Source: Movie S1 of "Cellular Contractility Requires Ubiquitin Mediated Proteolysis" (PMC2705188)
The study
The authors use time-lapse microscopy of cultured cells to study how microtubules and the RhoA/actomyosin pathway relate to cell contraction, in attached, detached and dividing cells, using drugs, mutants and expressed proteins.

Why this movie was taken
It is a basic check of a drug used throughout the study. NIH3T3 mouse fibroblasts stably express α-tubulin fused to the red fluorescent protein mCherry, shown here in greyscale, so brightness reports where tubulin is, whether in microtubules or free. There is a single fluorescence panel. The cells are filmed first without drug; then nocodazole, a drug that acts on tubulin, is added (2 µM is the concentration given in the methods). A label under the image reads "Nocodazole added to the medium"; the caption suggests addition at about 108 min, but the exact moment is not clearly stated. The printed clock runs from 0 to 160 min, probably one image every 4 min (inferred from the frame count). No scale bar is given.

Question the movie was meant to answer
Does the tubulin pattern in these cells change after nocodazole is added, and if so, how and how fast?

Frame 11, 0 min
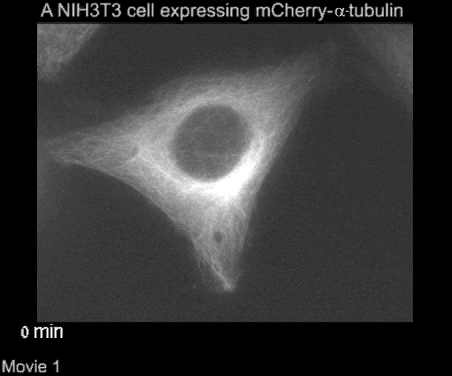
This spread NIH3T3 fibroblast is in its untreated state, with an interphase microtubule array extending from the cell centre into three tapering corners. Microtubules are polymers of α/β-tubulin dimers. In fibroblasts many grow from the centrosome, and their plus ends switch between growth and shrinkage, so polymer constantly exchanges with a free dimer pool. The array carries organelle traffic, supports cell polarity and, in other work, restrains contractility by holding the RhoA activator GEF-H1 inactive.

The mCherry-α-tubulin here resolves into fine fibres that curve around the nucleus and run lengthwise into the protrusions, so much of the tubulin is polymerized; the haze between them mixes free dimers with out-of-focus microtubules. The signal peaks beside the nucleus, probably where microtubules converge on the centrosome, though the cell is also thick there. The nucleus largely excludes tubulin, and the faint strands crossing it are probably microtubules passing above or below. A small tubulin-free spot in one protrusion is perhaps a vacuole.

Nocodazole will test how much this array depends on continued dimer addition: it binds tubulin and blocks assembly, so dynamic microtubules should shrink without regrowing, and fibres should give way to diffuse signal. The drug-free period shows how the array behaves by itself.

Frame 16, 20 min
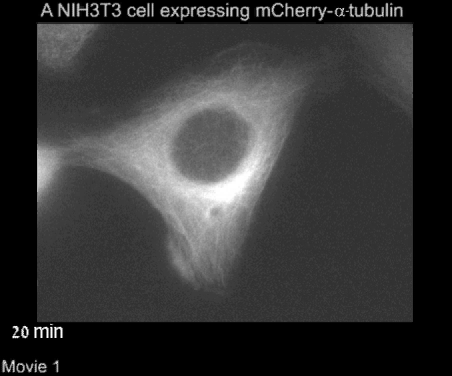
The untreated fibroblast keeps its microtubule array while reshaping its edge. The lower protrusion, a single point at 0 min, splays into two prongs by about 12 min and ends as a blunt, fibre-filled front with a side lobe at 20 min. Along the upper margin, faint tubulin fibres come to curve into a new rounded extension. Actin assembly probably pushes the membrane out here, with microtubules growing or being carried in behind it, but actin is unlabelled and individual plus ends cannot be followed.

The left corner narrows to a stalk where a bright neighbouring cell has arrived, perhaps through contact or local retraction. The tubulin-free spot moves toward the nucleus, mostly in the first 4–8 min, consistent with dynein-driven transport of a vacuole or with cytoplasmic flow.

Fibres are still crisp at 16 min, so their softer look at 20 min is probably focus rather than disassembly. Shape change alone therefore does not dismantle the array.

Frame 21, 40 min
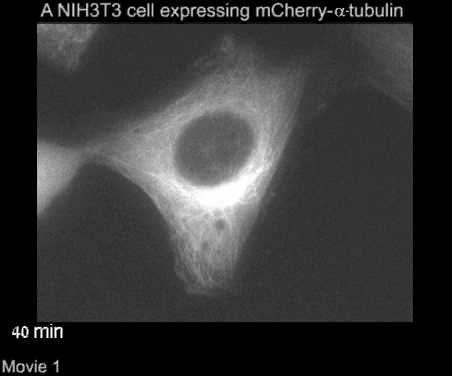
The untreated fibroblast keeps a dense microtubule array while its edge cycles between retraction and protrusion. The lower front's side lobe is withdrawn by 28 min, leaving a narrow, fibre-filled tip that broadens again from 32 min. The upper extension also fades, and a small irregular projection has replaced it by 36–40 min. Fibres are crisp again by 28 min, which supports loss of focus rather than disassembly at 20 min.

More tubulin-free spots appear in the lower protrusion: one near its side margin at 28 min, several by 36 min, and fewer, with one large spot near the nucleus, at 40 min. They are probably vesicles displacing cytoplasm, perhaps macropinosomes formed by the folding edge and carried inward along microtubules. Fusion could explain the drop in number, but so could movement out of focus.

The left corner shortens as the neighbour advances, consistent with retraction on contact or a pull between the cells. Actin and adhesions are unlabelled, so the forces cannot be assigned.

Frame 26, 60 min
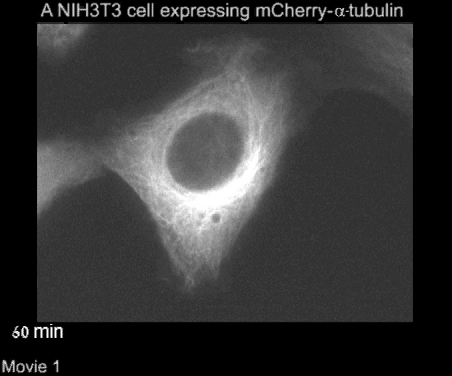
The untreated fibroblast now draws in its corners while its microtubule array stays dense, so the drug-free baseline includes partial retraction without loss of polymer. The lower front tapers, with fibres converging toward its tip, and the upper right corner pulls back toward the nucleus. The left stalk shortens into a broader contact as the neighbour's edge fills in beside it. Local actomyosin pulling and adhesion release probably drive this, but neither is labelled.

Protrusion continues elsewhere: a small lobe bulges from the right margin at 52–56 min and is gone by 60 min, while the upper projection spreads into a thin, irregular veil. Fibres curving past the nucleus toward that corner stand out by 60 min, perhaps because microtubules reorient or are swept together, though focus may contribute.

The large tubulin-free spot drifts only slightly inward and stays just outside the bright perinuclear zone, consistent with a vesicle nearing the end of inward transport or hindered by crowding there.

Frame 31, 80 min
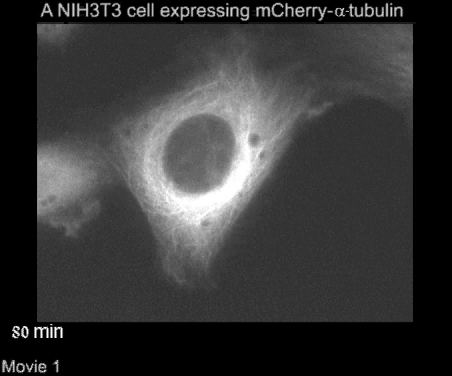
The untreated fibroblast reverses its earlier retraction at the upper right and rebuilds a protrusion there, and microtubules fill it within minutes. A thin spur appears along that margin at 64 min and lengthens by 68 min. The edge is ruffled at 72 min, and by 76 min roughly parallel fibres run from beside the nucleus into a broad corner, which narrows to an irregular strand by 80 min. Actin probably pushes the edge out first, with microtubules growing or being drawn in behind it.

A large tubulin-free spot appears between the nucleus and this corner at 76 min, just after the ruffling, and persists at 80 min beside a smaller one. This timing modestly supports macropinocytosis, although the spot's entry is not seen and it could have come into focus.

On the left, the neighbour advances rather than retreats: its visible area grows by about two-thirds, its pointed edge becomes a broad ruffled front, and the boundary shifts slightly toward this cell as the cell's own corner shortens. The two margins stay in contact or overlap, so this cell probably yields to a spreading neighbour, by contact-induced retraction or by being pulled in from inside. The array stays dense and fibrous, showing that polymer keeps pace with extensive remodelling before the drug.

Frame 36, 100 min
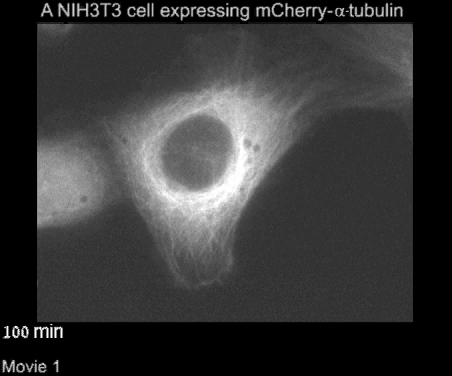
The fibroblast rebuilds its lower front and keeps a fibrous microtubule array, so just before the expected drug addition its tubulin still looks largely polymerized. The front tapers to a narrow tip by 88 min. A small lobe then appears on its right side at 92–96 min, and by 100 min the front is broad and blunt, with fibres fanning almost to its thin, faintly bright rim. Actin-driven spreading probably leads, with microtubules growing or being carried in behind it.

At the upper right, the irregular strand ruffles until 88 min and is gone by 92 min. Fibres then extend toward the neighbour there, perhaps making contact, though overlap cannot be excluded.

The left neighbour's ruffled edge sweeps toward this cell, shrinks by 92 min and leaves a smooth, rounded margin, consistent with local protrusion ending.

The large tubulin-free spot keeps the same distance from the nucleus until 88 min, so inward transport of this vesicle, if it occurred, has stopped at the edge of the dense perinuclear array. By 92 min two smaller spots of similar contrast lie there, one at the old distance and one slightly farther out. Splitting of a macropinosome or arrival of a second vesicle could explain this, as could a focus change.

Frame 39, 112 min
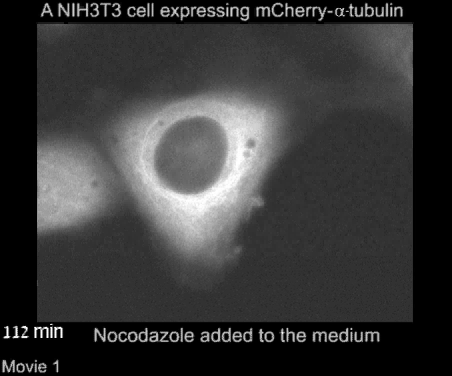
The fibroblast begins to lose its microtubule array from the outside in, as expected when nocodazole blocks dimer addition and shrinking microtubules cannot regrow. Fibres persist unchanged at 104 and 108 min although the drug label is already on, but by 112 min the periphery carries mostly diffuse tubulin. Curved fibres still wrap much of the nucleus, with fine texture just below it. They may be more stable microtubules, or the centre may simply be where shrinking fibres disappear last. The neighbour at the upper right loses its visible fibres in the same interval, which points to the drug rather than to an event in one cell. This fits addition near 108 min, and shrinkage at micrometres per minute, known from other cells, is fast enough.

The tubulin-free spots stay sharp and the nuclear rim becomes crisper, so general defocus does not explain the change, though the thin periphery may lie below the focal plane. The strands across the nucleus vanish too, supporting their identity as microtubules, and the nucleus still excludes the released tubulin.

The lower front remains as a faint footprint and a faint veil persists at the upper right, so tubulin leaves these regions without full edge retraction. Small ragged projections appear along the lower right margin; they could be ruffles or early contractile blebs, perhaps from GEF-H1 release, which nocodazole causes in other cells (PMC7399486) but which is not measured here.

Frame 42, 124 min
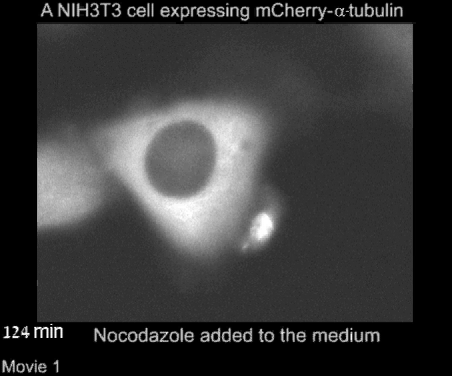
The fibroblast completes the loss of its microtubules, and no array regrows, as expected while nocodazole keeps dimers from assembling. Outer fibres are gone by 116 min, whereas faint curved bands close to the nucleus fade more slowly and are barely resolved by 124 min. The nuclear rim stays sharp, so blur is unlikely to account for this delay. A perinuclear set of longer-lived microtubules would fit, though none of them is identified by a stability marker here.

The ragged projections on the lower right margin become a folded, ruffle-like structure by 116 min, which brightens by 120 min and compacts into a dense lump with a dim halo by 124 min. Folded or clustered blebs piled into a thick mass could explain this, perhaps driven by RhoA-dependent contraction, but neither RhoA nor myosin is labelled. A tubulin-rich aggregate or a separating fragment is also possible, since its link to the cell is unclear.

The nucleus and left corner shift toward the neighbour as the right side draws in, so the cell repositions without rounding up.

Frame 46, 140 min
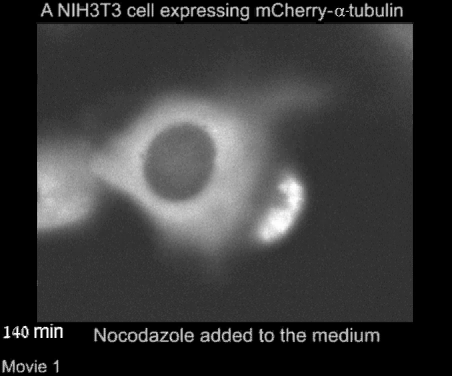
The fibroblast stays without resolvable microtubules yet keeps changing shape, so its edge activity does not need an intact array. Tubulin remains diffuse and excluded from a sharply outlined nucleus, as expected while nocodazole blocks assembly. At the upper right a fibreless arm takes shape by 132 min and is more distinct by 140 min. It forms within the faint veil that remained there after the fibres were lost, so a thin sheet may be gathering or thickening as cytoplasm flows in, rather than a wholly new protrusion being pushed out by actin. The left corner narrows to a stalk that meets the neighbour, and the lower end shortens to a faint point.

The dense lump stays compact until 132 min, then opens into a lobed crescent by 136 min that is fuller at 140 min. Tubulin signal in this region nearly doubles from 132 to 140 min while the rest of the cell dims by several percent, as if cytoplasm flows into the mass. Faint signal also bridges it to the body. Together these argue against an inert aggregate and favour a thick ruffled or blebbing rim on a thin sheet, possibly powered by RhoA and myosin. Local thickness could explain why it outshines even the perinuclear cytoplasm, but a motile fragment is not excluded.

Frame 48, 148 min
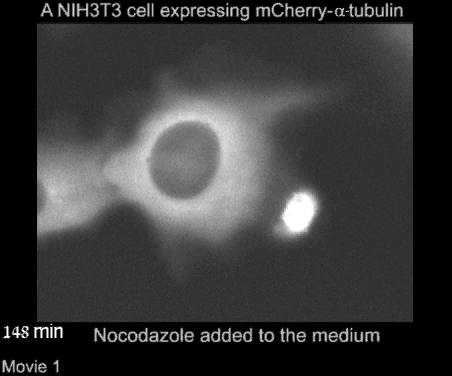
The fibroblast still has no resolvable microtubules 40 min after the likely drug addition. Its main body keeps almost the same outline, apart from slight shortening at the lower end, while thin processes change at the edge. The upper right arm thins to a faint strand, and small fibreless spikes emerge above and below the nucleus at 144 min and are clearer by 148 min. Because the body hardly contracts, they are more likely new protrusions, probably actin-driven, than retraction fibres, though thin existing processes could have thickened into view. The left corner blunts as the neighbour moves in, its nucleus now entering view, so the contact broadens.

The bright crescent shortens by 144 min and closes into a compact, intensely bright lump with a dim tail by 148 min. Its area falls by about 30% while its total signal changes little, so the same cytoplasm seems to be packed into a thicker mass rather than lost. Having been compact at 124–132 min and open at 136–140 min, it appears to cycle, which suggests contraction and relaxation, probably by actomyosin. Faint signal still reaches toward it from the body, but it lies slightly farther from the nucleus, so a separating, still motile fragment remains possible.

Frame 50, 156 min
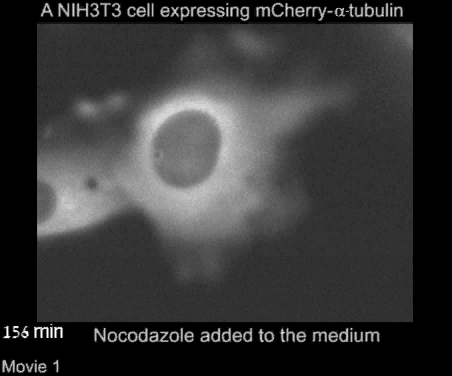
The fibroblast, still without resolvable microtubules, disperses its dense lower-right mass and spreads faint, fibreless cytoplasm around much of its edge. By 152 min the intensely bright lump has given way to a dim lobe linked to the body by a row of smaller lobes, and by 156 min a thin sheet continuous with the body lies there. Between 148 and 152 min the tubulin signal lost from the lump, roughly a tenth of the cell's total, reappears in the rest of the cell, while the total hardly changes. This favours a thick, folded or blebbing part of the cell that relaxed and returned its cytoplasm over either an inert aggregate or a fragment that drifted away.

A bright patch flares at the lower end at 152 min and is replaced by two blunt prongs, while the upper right arm widens. Patches also brighten beyond the upper margin and beside the neighbour, but their owner is unclear. They are probably ruffles or blebs powered by actin and myosin, both unlabelled. Edge activity thus appears on several sides, as might be expected if losing microtubules weakens polarity, yet the cell does not round up. The contact with the neighbour broadens until the boundary blurs.

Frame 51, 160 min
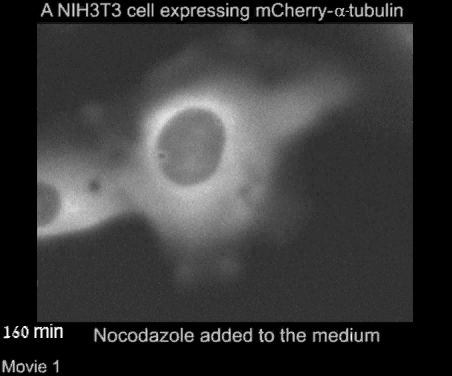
The fibroblast ends the movie with its tubulin still diffuse and no array regrowing, about 52 min after the likely drug addition, so nocodazole's block on assembly holds while the edge keeps remodelling. The upper right arm widens into a broad, fibreless lobe and a faint veil spreads above the nucleus, whereas the thin sheet at the lower right fades and the two lower prongs move apart. The bright patches beyond the upper margin and beside the neighbour nearly vanish within 4 min, which fits short-lived ruffles or blebs, though they could have left focus. Actin and myosin probably drive these changes, but both are unlabelled.

The movie answers its question: fibrous tubulin gave way to diffuse signal within minutes, first at the periphery by 112–116 min and then around the nucleus by about 124 min, and stayed diffuse. A few stable microtubules below the focal plane could be missed. This edge also protruded and retracted before the drug, but none of its earlier ruffles came near the brightness of the mass seen at the lower right from 120 to 148 min, so piling up of cytoplasm at the edge is new here. With one cell and no vehicle control or washout, this fits increased contractility but does not establish it.

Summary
This NIH3T3 fibroblast maintains its microtubules by continual exchange between polymer and free α/β-tubulin dimers. From 0 to 108 min, mCherry-α-tubulin shows a dense fibrous array that curves around the nucleus and fans into the corners. The array persists while the cell reshapes: the lower front splays by 20 min, the corners draw in by 60 min, an upper right protrusion is rebuilt by 76 min, and the lower front broadens again by 100 min. Actin and myosin probably drive these movements, with microtubules following, but neither is labelled.

By 112 min peripheral fibres have largely given way to diffuse tubulin, while curved fibres around the nucleus fade more slowly, to about 124 min. This is expected when nocodazole blocks dimer addition while existing microtubules shrink. No array regrows by 160 min, and the nucleus still largely excludes tubulin. The edge nevertheless stays active. A bright mass at the lower right gathers, opens, compacts and disperses between 116 and 156 min, and a fibreless arm grows out of a faint veil at the upper right. The cell does not round up.

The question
Yes, the tubulin pattern changes, and the movie answers this clearly for one cell. Fibre contrast is unchanged at 104 and 108 min, falls at 112 min and reaches its floor in the outer cytoplasm by 116 min and near the nucleus over the next several minutes. The nuclear rim stays at least as sharp as before, so defocus does not explain the loss. The upper right neighbour loses its visible fibres in the same interval.

The speed is answered only partly. Disassembly takes about 4–8 min at the periphery and up to about 16 min around the nucleus, counted from 108 min, but the delay after addition is uncertain because the label is already on at 104 min. In another NIH3T3 cell of the study (Movie S4), tubulin also turns largely diffuse within about 8 min of nocodazole. A few surviving microtubules below the focal plane could be missed. With no vehicle control or washout, drug specificity and reversibility remain untested, and increased contractility cannot be established.

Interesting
1. The lower right mass is compact at 124 min, a lobed crescent at 140 min, compact again at 148 min and dispersed by 156 min. It is far brighter than any edge structure of this cell before the drug. The rest of the cell dims as it fills and regains the same amount of signal as it disperses, so it is probably thick cytoplasm continuous with the cell rather than an aggregate or lost fragment. Movie S4 shows similar bright edge masses in a treated cell, phase-dense and short-lived. Confidence is high in the shape changes, moderate in continuity with the cell, and low in actomyosin as the cause. Membrane, actin and myosin markers, with and without a ROCK inhibitor or blebbistatin, could test it.

2. Fibres around the nucleus outlast those at the periphery. They could be a short-lived set of more stable microtubules, or the last remnants of fibres shrinking toward the centre. Confidence is moderate to high that they persist longer, but low on stability as the reason. Confocal imaging every few seconds, then staining for acetylated or detyrosinated tubulin, would test this.

3. Before the drug, tubulin-free spots appear near active edges, and some move toward the nucleus, while the large upper right one holds its distance. They may be macropinosomes carried by dynein. Confidence is moderate that they are vesicles, but low on origin and transport. Fluorescent dextran uptake, with dynein inhibition during tracking, would test both.

